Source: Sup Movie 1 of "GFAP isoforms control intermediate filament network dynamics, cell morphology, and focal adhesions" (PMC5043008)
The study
GFAP is the main intermediate filament protein of astrocytes. The authors compare two of its isoforms, GFAPα and GFAPδ, which differ only in their C-terminal tail, by expressing them in human astrocytoma cells and primary human astrocytes, and examine the filament network and the cells' behaviour.

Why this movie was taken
To follow tagged GFAPδ over a long period in living cells. U343MG human astrocytoma cells, chosen because they move less than the U251MG line used elsewhere, were transfected with GFAPδ carrying GFP at its N-terminus. Imaging began 4 h after transfection. Single panel, greyscale GFP fluorescence: bright signal is GFP–GFAPδ; untagged filament proteins are not visible. Wide-field microscope, 40x objective, 37 °C. The printed clock (h:min) runs from 00:00 to 47:30 over 96 frames, about 30 min apart. Scale bar 20 µm. A wider field; Movie 2 zooms in on one of its cells.

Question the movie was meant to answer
Where is GFP–GFAPδ within living cells over about two days, and do its amount, form or distribution change?

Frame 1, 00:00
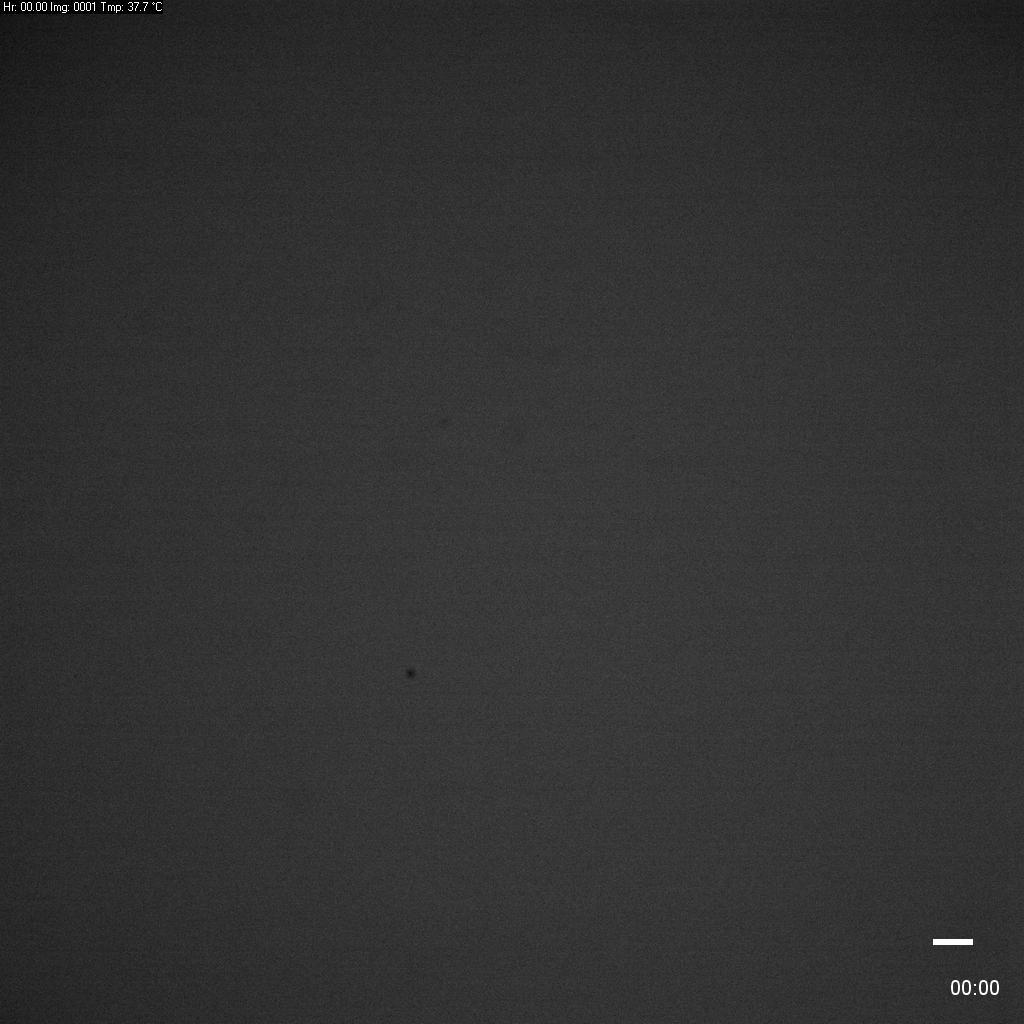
The system is a culture of human astrocytoma cells, glia-derived tumour cells that carry a cytoplasmic intermediate filament network. In such cells GFAPα normally pairs into dimers, then tetramers, which join end to end and side by side into long, flexible filaments, usually alongside vimentin; subunits keep exchanging with a soluble pool. GFAPδ has the same head and rod but a different C-terminal tail. In other work it assembles poorly alone and needs partners such as GFAPα or vimentin, and an excess of it can collapse the network. The GFP at its N-terminus sits beside the head domain, which drives assembly, so the tag itself could also disturb filament formation.

The experiment asks where newly made GFP–GFAPδ goes as it accumulates: into existing filaments, a soluble pool, or aggregates.

At this point, 4 h after transfection, no cell holds enough fluorescent GFP–GFAPδ to rise above background; even brightened, the field shows no cell outline, filament or punctum. The cells are presumably there but unlabelled. Plasmid must still reach the nucleus, be transcribed and translated, and the GFP must fold and mature, so this is probably the lag before expression. The starting state therefore says nothing yet about the endogenous network, which is invisible here.

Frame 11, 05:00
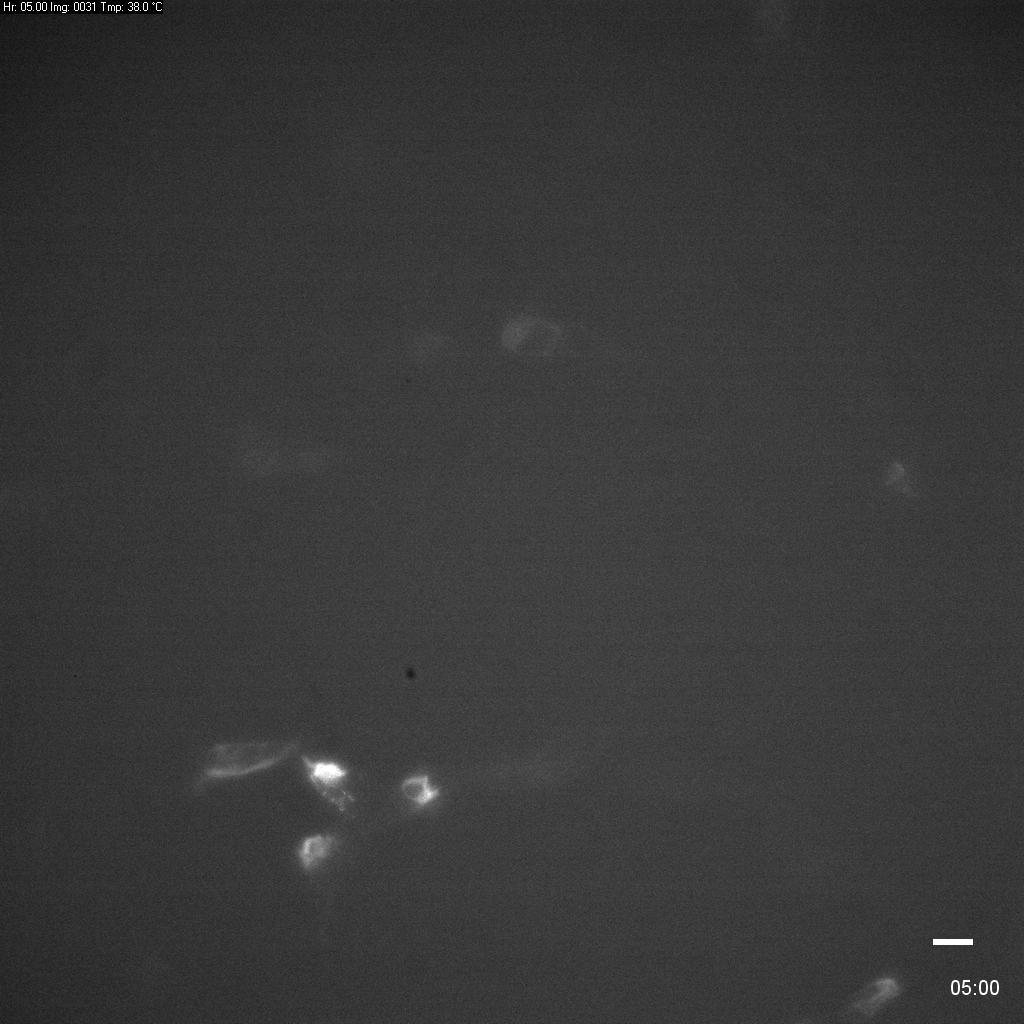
The cells have begun making GFP–GFAPδ, and within hours it concentrates in a few places rather than staying evenly spread. The lag suggested earlier holds: signal first rises above background, as faint haze, around 02:30, about 6.5 h after transfection. By 03:30 several neighbours are bright, while cells higher in the field only now light up dimly, one around a dark, nucleus-like region. Such staggered onset is expected of transient transfection, with varying plasmid delivery and expression.

The brightest cells already hold compact masses, one with small puncta beside it, while another region shows long bundle-like strands. So GFP–GFAPδ probably joins or coats existing filaments in places while also accumulating in clumps. In one cell, a cap with trailing strands at 03:30–04:00 becomes a compact mass by 05:00, consistent with a network collapsing inward, perhaps as GFAPδ exceeds its assembly partners. Retraction or rounding of the whole cell could look the same, since untagged filaments and cell edges are invisible.

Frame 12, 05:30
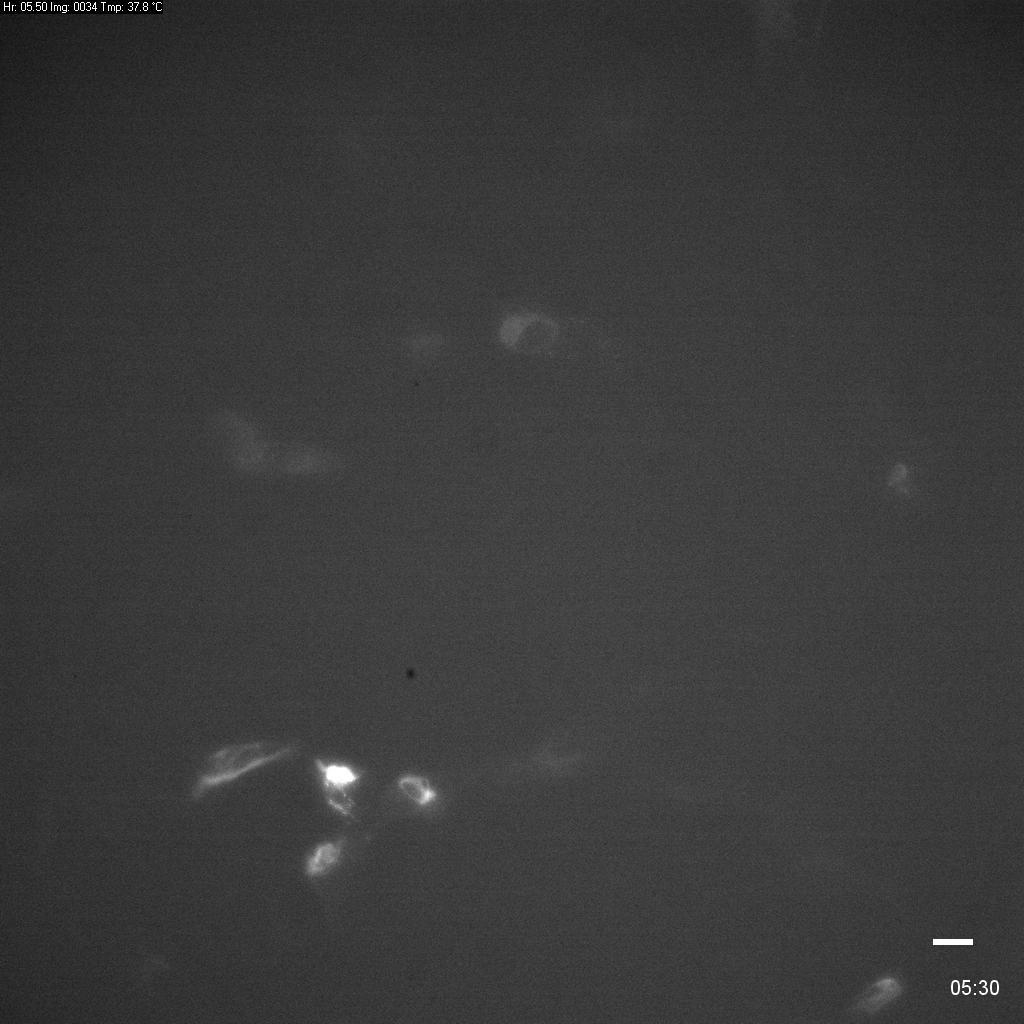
The expressing cells keep adding GFP–GFAPδ to the cytoplasm beside and around the nucleus, but unevenly: summed over the field, the signal rises by about a quarter in this half hour. The brightest cell gains about as much and the dim cell higher up gains about two thirds, while the long-bundle cell and the cell to the right of the brightest one hardly change. Synthesis rates or expression stages probably differ between neighbours.

That right-hand cell keeps its protein in a ring around a dark space, thickened at one side. The dim cell shows the same geometry as a crescent around a nucleus-sized space. Intermediate filaments commonly form a cage around the nucleus, so the protein may be joining that cage, though soluble protein excluded from the nucleus could also give the dim crescent.

In the brightest cell, the puncta beside the dense mass now look more like short threads, perhaps fragments lying along filaments or merging. The cell below it shows texture rather than a solid clump, which weakens the idea that all these compact masses are aggregates. The long bundle persists, so collapse is not universal at this stage.

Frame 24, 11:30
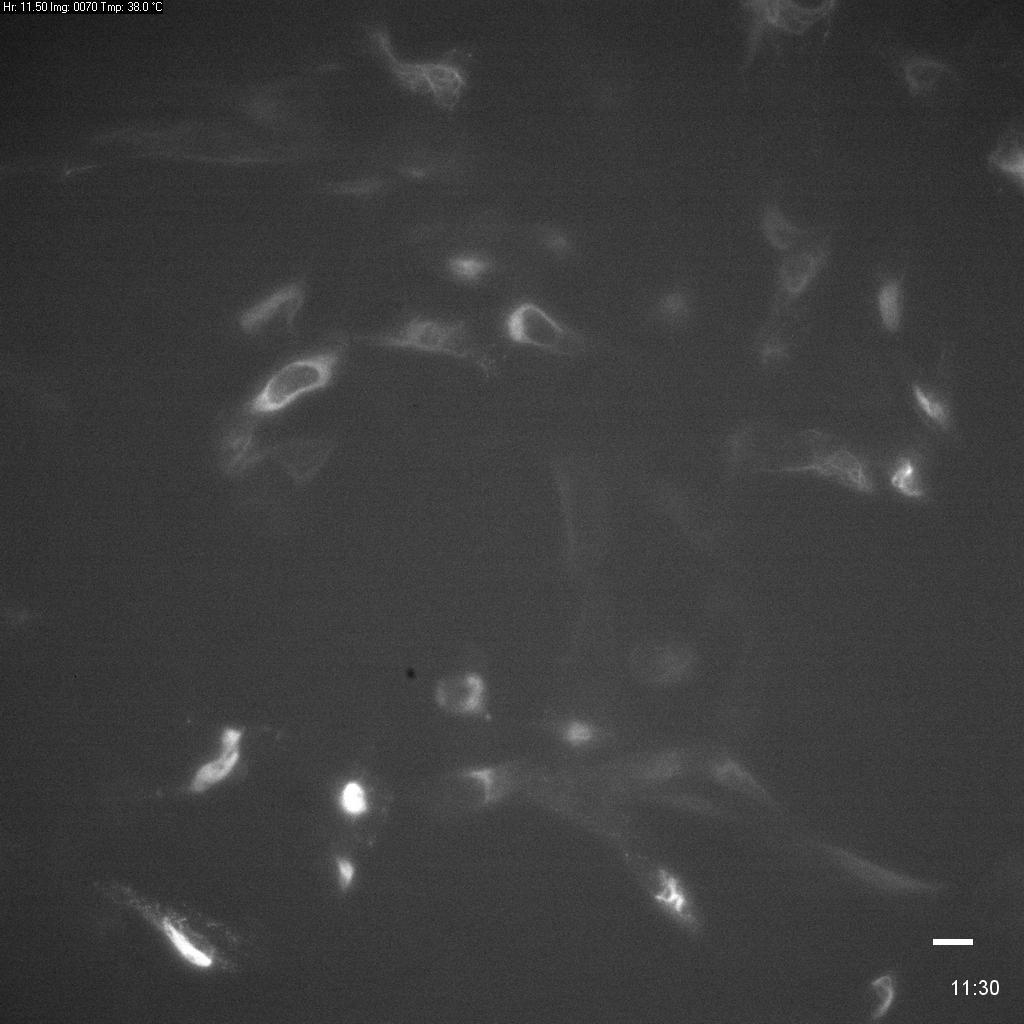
The culture now shows two fates for GFP–GFAPδ: new expressers spread it through filament networks, while the earliest expressers condense it. Many more cells have switched on, in staggered fashion. Near the top of the field and at the right, cells show fine filament meshes, and two upper cells brighten into sharp perinuclear cages. GFP–GFAPδ can therefore enter extended networks, so the tag does not block this, probably because endogenous vimentin or GFAPα supplies the scaffold.

In the brightest early cell, the threads merge into the mass by about 08:30, leaving a smooth, compact body. The cell below shrinks its textured signal to a small wedge. The long bundle I cited against collapse opens into a loop by 06:30, then narrows and folds, so it was only delayed. The neighbour's ring becomes a bent strand within faint, wider haze, favouring network collapse over whole-cell rounding there.

At lower left, a later expresser builds a dense bundle surrounded by puncta and short pieces, perhaps unincorporated particles or fragments.

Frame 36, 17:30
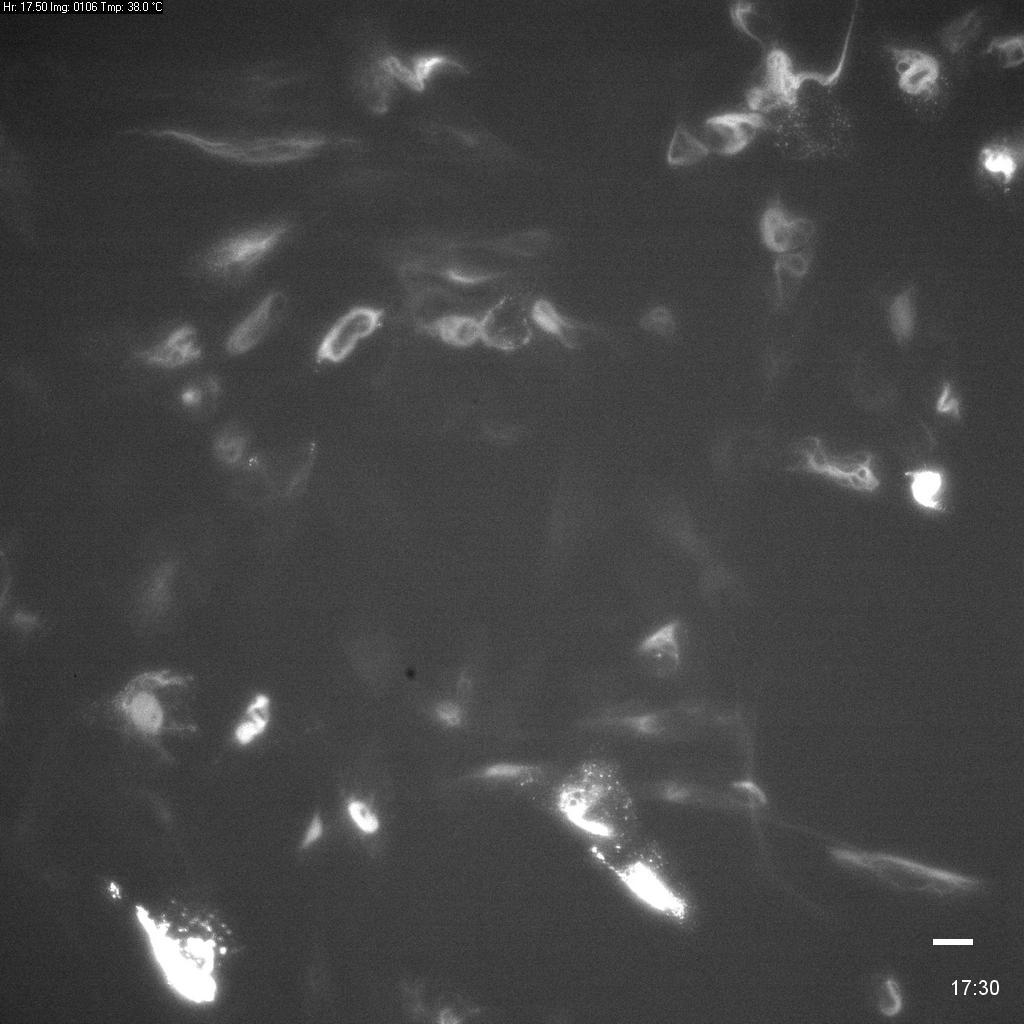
Condensation is now overtaking many of the later expressers too, so the two fates I described look more like stages, reached at different times and perhaps set by GFP–GFAPδ dose. The clearest sequence is in the cell beside the lower-centre expresser: faint haze at 11:30, scattered puncta by 13:30, then a dense curved mass with puncta still around it. New protein probably first forms small particles, some of which join the mass. The lower-centre and lower-left cells amass far more protein, though saturation exaggerates the size of their masses.

One left-hand cell distributes its signal differently. From 13:30 it fills a smooth oval about 20 µm across that outshines the surrounding cytoplasm, with a small dark spot inside by 17:30, like a nucleus with a nucleolus; faint strands appear around it later. Some GFP-bearing product probably enters this nucleus, perhaps a fragment, though no DNA marker confirms it.

Existing networks also coarsen. Near the top, one mesh narrows into a kinked bundle, and at the right another becomes thick, looped strands while its neighbour saturates as a compact body. Extended bundles at upper left and lower right persist and brighten.

The early smooth body shows a dark centre, so it was probably a tight ring or coil.

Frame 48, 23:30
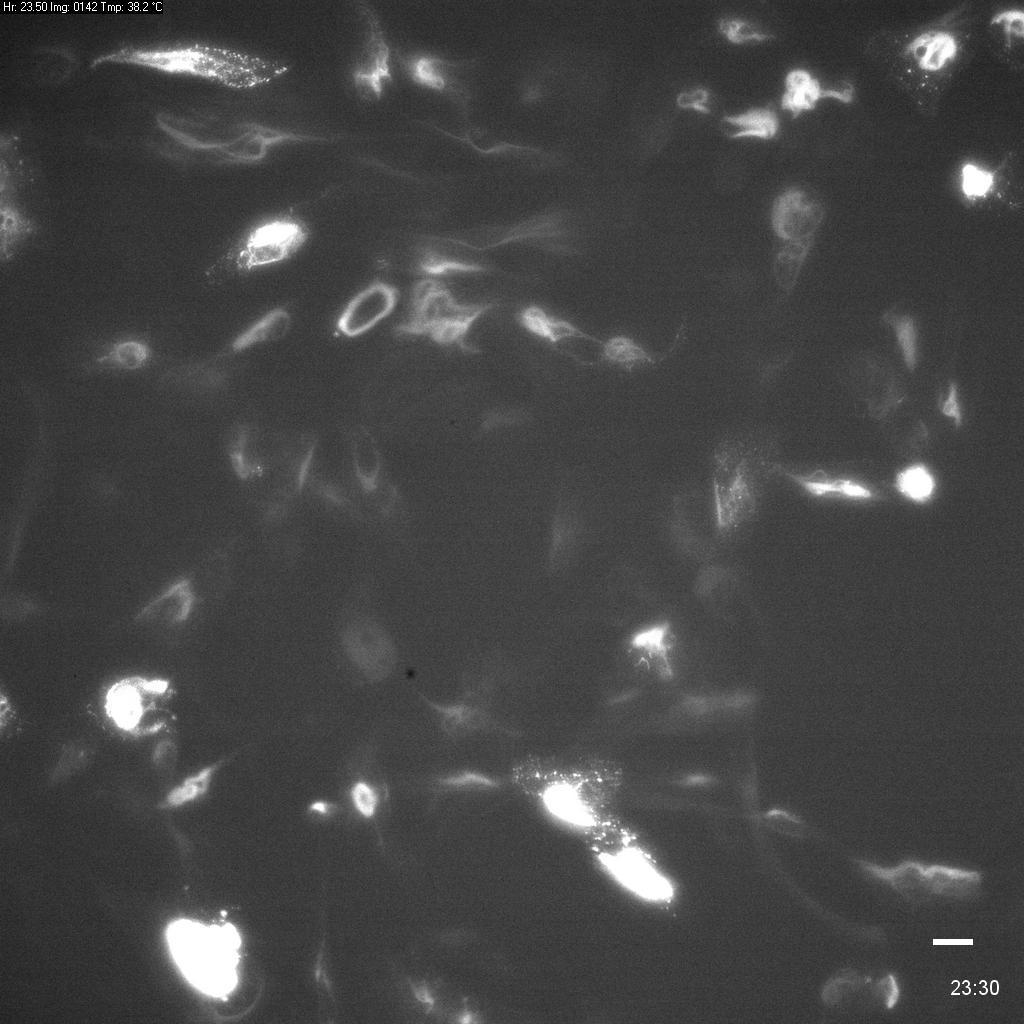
The cells keep making GFP–GFAPδ, and its form still seems to depend on how much accumulates. In the brightest cells, particles give way to compact bodies: the lower-left cell's puncta dwindle as its mass becomes lobed by about 20:30, then rounded and smoother, so they have probably been absorbed. Its lower-centre neighbour also compacts its curved mass but still has many puncta, perhaps from continued synthesis. A late expresser at upper left brightens from about 20:00 around one bent strand, and puncta line its cytoplasm by 21:30–22:00.

The left-hand cell with the nucleus-like oval keeps that oval bright while strands and puncta thicken into an arc beside it, so filament assembly and the probable nuclear signal coexist. A dimmer cell above it turns haze into strands arching around a nucleus-sized space, with no obvious puncta, consistent with lower doses entering existing filaments.

Established networks continue to contract. A long upper-right process shortens into a knot, the right-hand looped strands draw into a narrow bundle, and the lower-right bundle buckles. The compact body beside that narrow bundle loses its tail and becomes a smooth sphere between 20:30 and 21:30, then knobbly and round again, so whole-cell rounding contributes at least there. The upper perinuclear ring and the early small ring persist, so a solid mass is not an inevitable endpoint.

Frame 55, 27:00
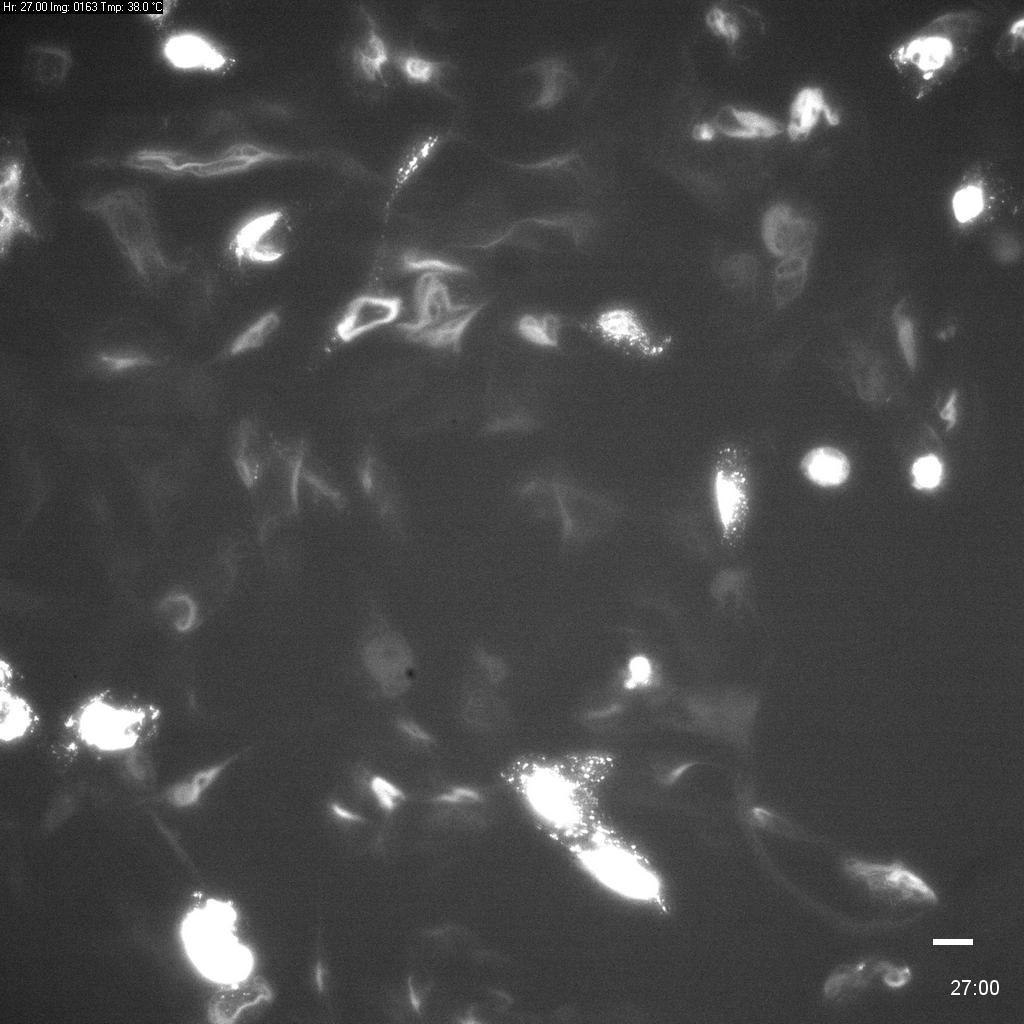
More cells now reach the condensed state, apparently by two routes. In the cell left of the right-hand rounded one, haze with puncta and a straight strand becomes a dense mass ringed by puncta by 25:30, repeating the particle-to-mass sequence. A cell that already had strands, near the lower-centre pair, gathers them into a compact two-lobed body between 24:00 and 25:00, more like rapid network collapse.

Elsewhere the whole cell changes shape. The right-hand narrow bundle is still extended at 25:00, is a sphere at 25:30, bristles with knobs at 26:00 and is smooth again by 26:30. Such quick rounding with bleb-like knobs suggests detachment, mitosis or death, so neither this cell nor its earlier-rounded neighbour is clear filament fusion. The punctate upper-left expresser also shortens abruptly after 26:30.

One mid-field stranded cell brightens and gains puncta, perhaps as new GFP–GFAPδ exceeds what its filaments can absorb. Above the perinuclear ring, a narrow process fills with puncta from 25:00, and by 27:00 a file of particles runs from it toward the ring, so this cell may hold particles along a long process. The ring persists, though it becomes angular, and the upper-left network stays extended as long parallel bundles.

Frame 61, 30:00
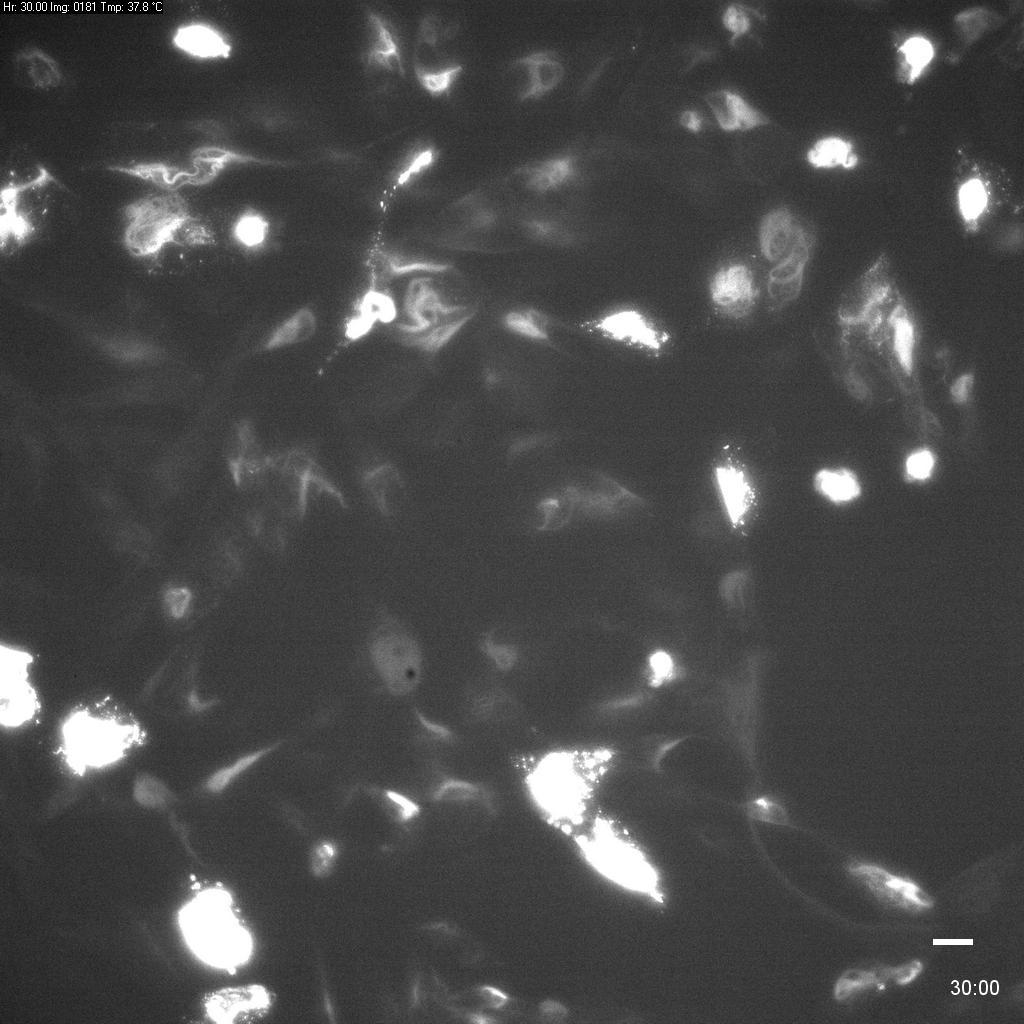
Cells that start expressing late still load GFP–GFAPδ into extended networks, even as older networks collapse around them. The cell beside the right-hand spindle-shaped one goes from faint haze at 27:00 to a broad mesh by 28:30, then thick, tangled strands with puncta by 30:00. This supports the idea that filaments take up the protein first and reorganise as it accumulates. An upper-left mesh also brightens, gains puncta from about 28:00 and rounds by 29:30.

Elsewhere condensation continues. The angular perinuclear ring, which I cited as stable, shrinks from 27:30: a dense body grows at one end and the ring closes to a small loop by 29:00, so it was only delayed. Particles now string along two thin processes that lead into this cell, as if feeding the mass, although half-hour frames cannot show which way they travel. The mid-field punctate cell likewise gathers its particles into a wedge-shaped mass.

The persistent upper-left bundles buckle into waves, perhaps because filaments slacken as the cell shortens. The upper-left crescent becomes a sphere between 29:30 and 30:00, fast enough to suggest whole-cell rounding. Neither right-hand rounded body has visibly divided, which weakens mitosis as the explanation there.

